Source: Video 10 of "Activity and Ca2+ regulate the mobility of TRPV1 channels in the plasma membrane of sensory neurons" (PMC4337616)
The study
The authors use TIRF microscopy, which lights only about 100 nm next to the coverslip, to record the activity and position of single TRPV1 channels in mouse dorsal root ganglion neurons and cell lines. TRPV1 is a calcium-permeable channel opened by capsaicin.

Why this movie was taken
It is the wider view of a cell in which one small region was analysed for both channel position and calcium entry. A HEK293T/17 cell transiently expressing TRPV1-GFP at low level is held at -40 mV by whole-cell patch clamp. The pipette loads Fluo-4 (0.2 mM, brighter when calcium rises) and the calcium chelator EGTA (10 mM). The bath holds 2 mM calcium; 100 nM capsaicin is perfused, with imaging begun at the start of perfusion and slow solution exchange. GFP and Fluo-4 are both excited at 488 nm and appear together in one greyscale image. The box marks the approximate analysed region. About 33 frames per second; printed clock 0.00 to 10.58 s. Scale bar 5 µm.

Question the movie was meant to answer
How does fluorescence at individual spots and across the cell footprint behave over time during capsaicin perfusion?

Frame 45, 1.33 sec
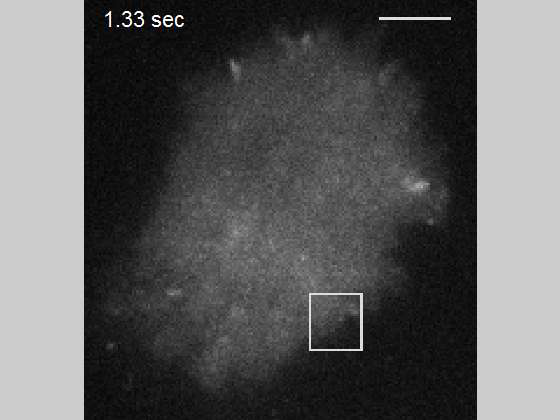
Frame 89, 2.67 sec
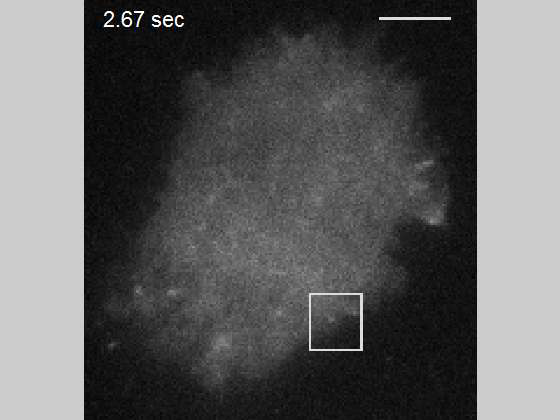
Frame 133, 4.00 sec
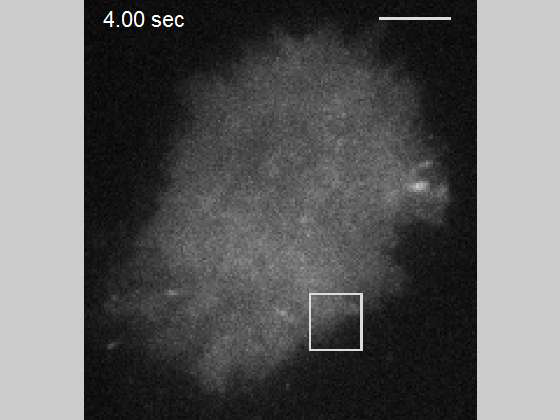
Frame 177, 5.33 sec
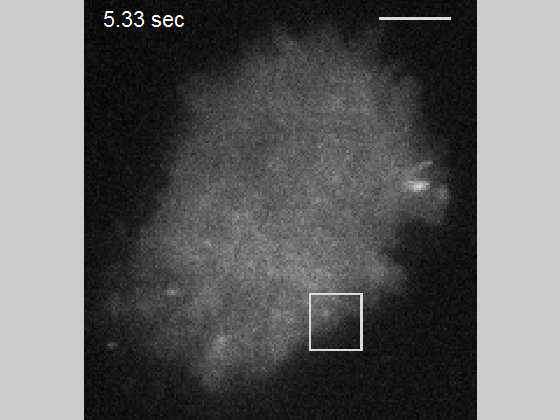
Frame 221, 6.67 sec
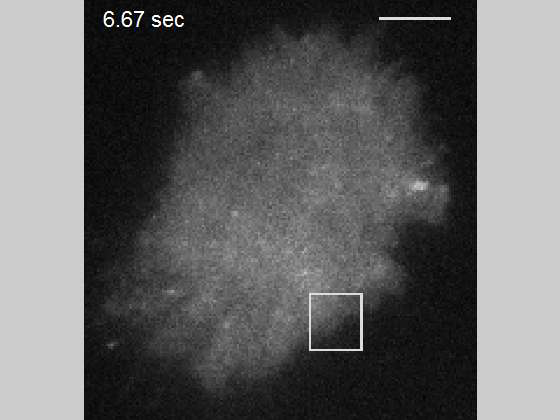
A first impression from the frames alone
A fixed hotspot under the cell centre seems to flash repeatedly through the movie, so interior events are not all randomly scattered. Seen in frames: a small spot appears at nearly the same place (within about 0.3 µm by eye) in many separate samples, for example near frames 20, 70, 110, 140, 190, 250-270 and 330, and is weak or absent in between. A second place about 2 µm away is brighter near frames 240, 300 and 330. The notes treat interior signals as brief scattered events. Inference: one immobile TRPV1 channel or small cluster may gate repeatedly here, so channels can be held in place without a margin or membrane fold. Repeated vesicle docking at one site, or membrane touching down on the glass, could look similar. The location was judged by eye from sampled frames in a noisy background.

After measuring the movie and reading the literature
Recurring dim channel-sized dots at one bright patch
In the one cell filmed, a small spot under the middle brightens 13 times in 10.6 seconds, but the flashes look more like tagged channels drifting over a permanently brighter patch than like one fixed channel opening to let calcium in.

What could not be tested comes first. GFP and Fluo-4 share one channel, and this cell has no capsaicin-free recording or membrane marker, so what the dots are and why the place is bright are inferred. This is one site in one cell.

The reader saw a spot under the cell centre flashing at one place and suggested a fixed TRPV1 channel gating there. The recurrence is real: 13 events in 350 frames within 0.35 µm, above uniform chance, with temporal variance well above the cell's. Six of the seven times the reader listed have an event. The second site fits poorly: 1 of 3 listed times, and mostly a steady spot.

Three findings change the meaning. First, the spot sits on a permanent broader bright patch and never goes dark. The cell has about 40 such maxima, and events become denser as steady brightness rises. Allowing for that, the site is borderline: 9 events against a 99th percentile of 9.0 at 6 SD, 8 against 7.0 at 7 SD.

Second, the nine fitted flashes average 0.16 µm wide, like 61 dots seen in the first two seconds, whereas the boxed sparklet is 0.36-0.43 µm in four of five windows. Flashes begin at 0.3 s, and number 6 in the first half and 7 in the second, although capsaicin and background calcium rise.

Third, positions spread over 0.5 µm. Of three flash windows viewed frame by frame, one shows a dot sliding away and two show two dots side by side.

Against this reading: the spot filter favours narrow features; cell-wide events do increase late, from 51 to 142 per 50 frames; one sparklet window was only 0.25 µm wide; the comparison rests on one sparklet here and one in Video 7 under other conditions; and wider windows around the flashes gave broader fits. Gating at a fixed channel is therefore unsupported, not excluded.

The best account is TRPV1-GFP particles dwelling in or crossing a brighter spot of footprint (about 0.6). The paper's legend already describes a dynamic pool of TRPV1-GFP features, Fig 4 shows slow and fast channels, Fig 2 immobile sparklets, and Fig 5 plots only the boxed channel. Recurrence is not mapped. Video 6, the only testable other movie, gave no clear repeat, but that test is weak: it recovers the present site at 5 SD, not at 6 SD.

The nearest opened paper, PMC2952625, reports TRPM8 particles lingering and hopping between corrals; confined TRPV1 is also known. What remains is a possible shared dwelling place in one cell. Tracking in raw data with a red-tagged channel and a membrane marker would decide.

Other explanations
1. One immobile TRPV1 or small cluster gating repeatedly (reader's reading), about 0.12. For: recurrence above uniform chance; immobile sparklets exist in the paper; the brightest flash is late. Against: narrow profile in the 9 fitted events (sigma 1.5-3.0 px); early start; 6 versus 7 events in the two halves; 0.5 µm spread; two dots at once; graded trace rather than two levels, judged by eye.
2. One channel wandering in a corral of about 0.5 µm, dimming with depth or GFP blinking, about 0.15. For: restricted area. Against: two dots at once and one departure, though these are few.
3. TRPV1-independent brief calcium events, about 0.05. The paper plots spiky events in untransfected HEK cells. For: spiky trace. Against: narrow profile.
4. Vesicle docking or membrane flicker, about 0.06. For: bright patch. Against: flashes are tighter than the patch and mostly offset 3-4 px from it (not in frames 28-33), and r = -0.002 with cell brightness.
5. Noise or compression alone, about 0.02. Against: checks. Compression block edges are visible near the site and some clustering elsewhere follows rows.

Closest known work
Nearest: PMC2952625 (opened, passages): TRPM8-EGFP particles by TIRF in HEK-293T and F-11 linger 2-8 s in corrals of 0.4-0.8 µm and hop; rarely more than one spot stops at the same location. Same: transient dwelling in small areas. Differs: TRPM8, longer dwells, no recurrence count at one place.
PMC8395219 (opened, passages): TRPV1 and TRPV4 single molecules in HEK 293, an immobile state confined to about 150 nm domains. Same: confinement of TRPV1. Differs: diffusion states, not repeated visits.
PMC4357434 (opened, passages): caveolin-bound confined, microtubule-guided and free TRPV1 populations in CHO cells. Differs: ensemble fluctuation analysis.
PMC4337616 (source, opened): immobile and mobile TRPV1, no recurrence map.
PMC11548882 (abstract only): transient EGFR visits to lipid nanodomains.
Left as new: only a possible shared dwelling place for TRPV1 dots in one cell, with a borderline excess. Searches were; I found no report of it, which is limited to openly licensed papers.

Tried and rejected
Noise or compression as whole cause: rejected. Whole-cell flicker: r = -0.002. Sensor row: row 199 not among the extreme rows, though row-like clustering exists elsewhere. Coupling of the two sites: detrended r = 0.05. Uniform-random null: kept but judged too lenient; the brightness-matched null is borderline. One Video 7 fit (sigma 1.25) fell at the drawn cell outline and was discarded. Not run: a null excluding the site itself, a width test free of the detector's size bias, and full tracking of all 13 events.

